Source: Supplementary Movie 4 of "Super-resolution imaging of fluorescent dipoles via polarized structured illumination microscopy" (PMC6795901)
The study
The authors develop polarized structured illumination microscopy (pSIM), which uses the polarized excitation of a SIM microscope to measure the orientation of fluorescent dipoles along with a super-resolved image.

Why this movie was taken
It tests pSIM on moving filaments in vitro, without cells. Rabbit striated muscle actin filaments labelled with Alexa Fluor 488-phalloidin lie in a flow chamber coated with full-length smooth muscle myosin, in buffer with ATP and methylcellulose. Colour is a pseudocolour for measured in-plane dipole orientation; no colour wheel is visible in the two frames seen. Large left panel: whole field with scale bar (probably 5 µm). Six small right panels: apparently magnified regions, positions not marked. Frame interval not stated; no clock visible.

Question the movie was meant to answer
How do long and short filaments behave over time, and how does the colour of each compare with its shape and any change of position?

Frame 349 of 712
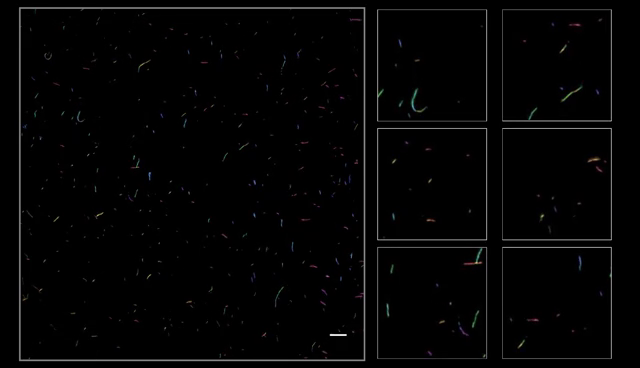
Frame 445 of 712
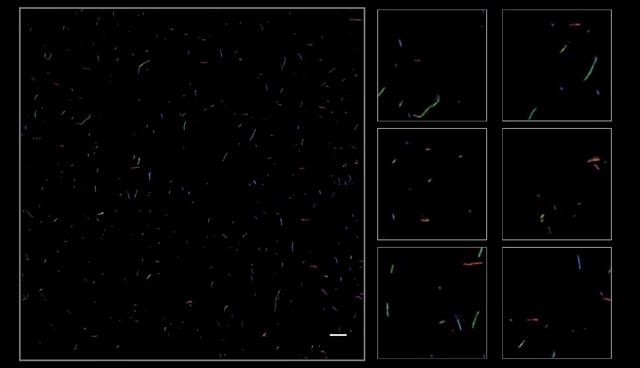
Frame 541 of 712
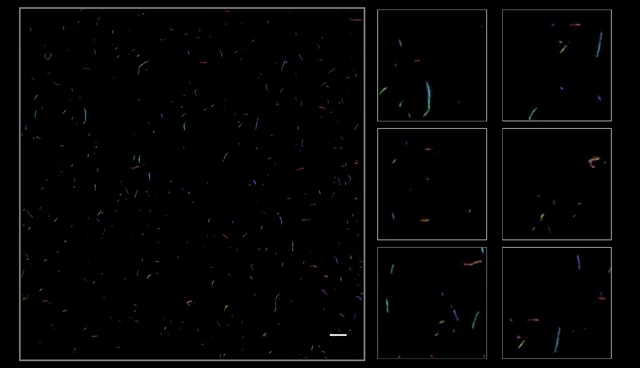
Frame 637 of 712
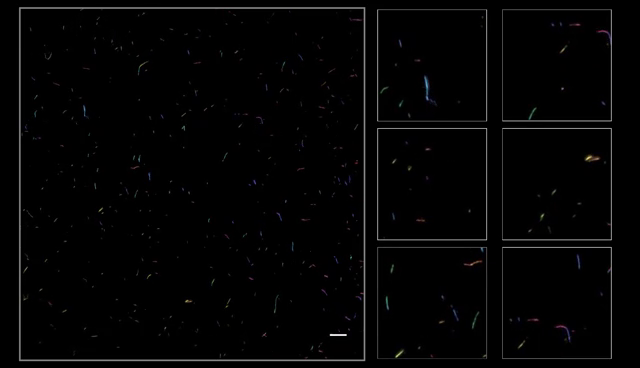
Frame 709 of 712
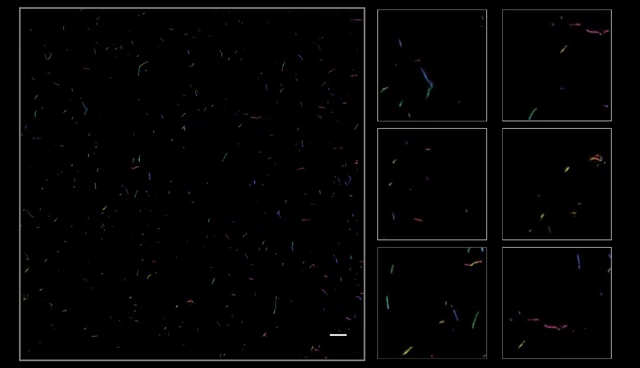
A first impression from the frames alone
A sharp hinge seems to travel with the gliding filament. Seen: after the U-turn the rear flips to one side (near 607-637), nearly straightens (648-668), then bends the other way (688-709). The hinge stays about the same distance behind the tip while the filament creeps forward. The readings differ across it, and the hinge often looks brighter than either arm. Known: a track-following body leaves its bend behind on the surface, and intact phalloidin-actin bends smoothly. Inference: a local soft spot, such as a partly severed or light-damaged stretch or an end-to-end join of two filaments, lets the rear swing. An ordinary buckle would not be expected to reverse at the same material point.

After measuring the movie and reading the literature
Gliding actin filament bends twice near its rear
One short actin filament pushed by myosin kinks near its rear, straightens, then kinks the other way at roughly the same distance from its tip; this could be a weak spot, but that distance shifts and the bends are no sharper than myosin can plausibly cause, so the movie cannot tell.

What failed first: the movie cannot decide between a soft spot and ordinary bending. Motors are invisible, the recording stops before any break, and no independent movie exists; Movie 3 is the same recording at higher resolution.

The event itself is real, once, in one of two long filaments traced. As the filament creeps forward its rear bends right (to -59 degrees), straightens, then bends the other way (to +58 degrees). Over nine usable frames the vertex advances 16.3 px while the tip advances 15.9, so it broadly moves with the filament, unlike an ordinary track-following bend at f43-48, which the same measurement finds fixed on the surface. The first reader was right about that.

The distance is less constant than reported. It ranges from 25.0 to 32.8 px. In the second bend the vertex advances twice as far as the tip, drawing about 6 px nearer to it, so it is neither a surface mark nor one exact point on the filament. The first bend looks closer to surface-fixed, but the tip moves too little to test this well. An earlier reading of mine, that both bends stay still on the surface, did not survive this retest. Two random bends would agree within 3 px in 18-23% of cases, which modestly favours a special place.

An old join is unlikely: contour length is about 48 px from the start, and earlier bends pass this position without lodging there. Damage formed at about f49 remains possible.

I prefer, at about 60%, two motor-driven bends of a loosely held rear. The last bend grows as the tail gains on the tip. The same filament made a zigzag of three alternating bends elsewhere at f10. The rear is dim and smeared while swung out and bright when straight, as a moving tail would be. A second filament reversed its bend from +62 to -21 degrees at nearly the same arc length, though its first bend was still moving along the body, so the match is imperfect. Against this account, tip speed does not predict bending. Detachment and compression are inferred.

The source paper shows the hooked filament in Fig. 4b at 26 s without comment, and the supplement passages read do not treat gliding. Motor-driven buckling in gliding assays is known (PMC7948409), as is simulated reversal without a defect (PMC12056559). What is left is one unresolved example.

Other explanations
1. Soft spot formed at about f49 (part-severing or light damage): about 25%. For: overall motion with the filament, reversal, the 18-23% coincidence. Against: 6 px shift in bend 2; no localised bend in f55-56 (expected if straight, so weak); no break by f60.
2. Old end-to-end join or nick: about 5%. For: short fragments meet the filament in f4-f10. Against: contour is about 48 px from the first frames and about 42-52 px in most traces, so nothing was added; earlier bends pass s about 28 px without lodging there.
3. SIM motion artefact as main cause: about 10%; likely contributor to arm doubling and vertex brightness in f52-54 and f59. Against: shape persists several images and contour is kept.
4. Thermal bending alone: negligible. Estimated rms about 9 deg over 0.4 um for a 17 um persistence length (own estimate, inferred pixel size), against peaks of 40-50 deg over about 10 px.

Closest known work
Nearest: PMC7948409 (opened), a gliding assay; states that myosin forces bend, shear and buckle actin, that force differences between neighbouring myosin attachments favour buckling, and that filaments usually break at sharp turns. Same: motor-driven buckling in gliding. Differs: HMM and gelsolin; no passage read tracks a bend by arc length or its reversal.
PMC12056559 (opened): simulated pinned actin; bending direction reverses without a second anchor or inactive motors. Differs: pinned and simulated.
PMC3545444 (opened): myosin filaments buckle and break single actin filaments, breaking curvature 5.6 per um. Differs: membrane-bound actin, breakage seen.
PMC6494787 (opened): dead heads obstruct sliding.
PMC8233940 (not opened): theory of hinged stiff filaments.
Left as new: one image series of a sign-reversing bend at roughly constant arc length on a free gliding filament, with unresolved cause.

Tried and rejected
My own earlier sawtooth reading (vertex fixed on the surface within each bend) was retested with 60 varied traces per frame and withdrawn: supported only weakly in bend 1 and contradicted in bend 2. Tip stalling as a general predictor: no correlation. A persistent dim or bright mark at the hinge: not found. Drift: excluded. Two-segment fits of f49, 55, 56: unreliable. Even frames 26-42 not traced; trace ends were placed by hand, then jittered and the tip refined by half-maximum in a check.

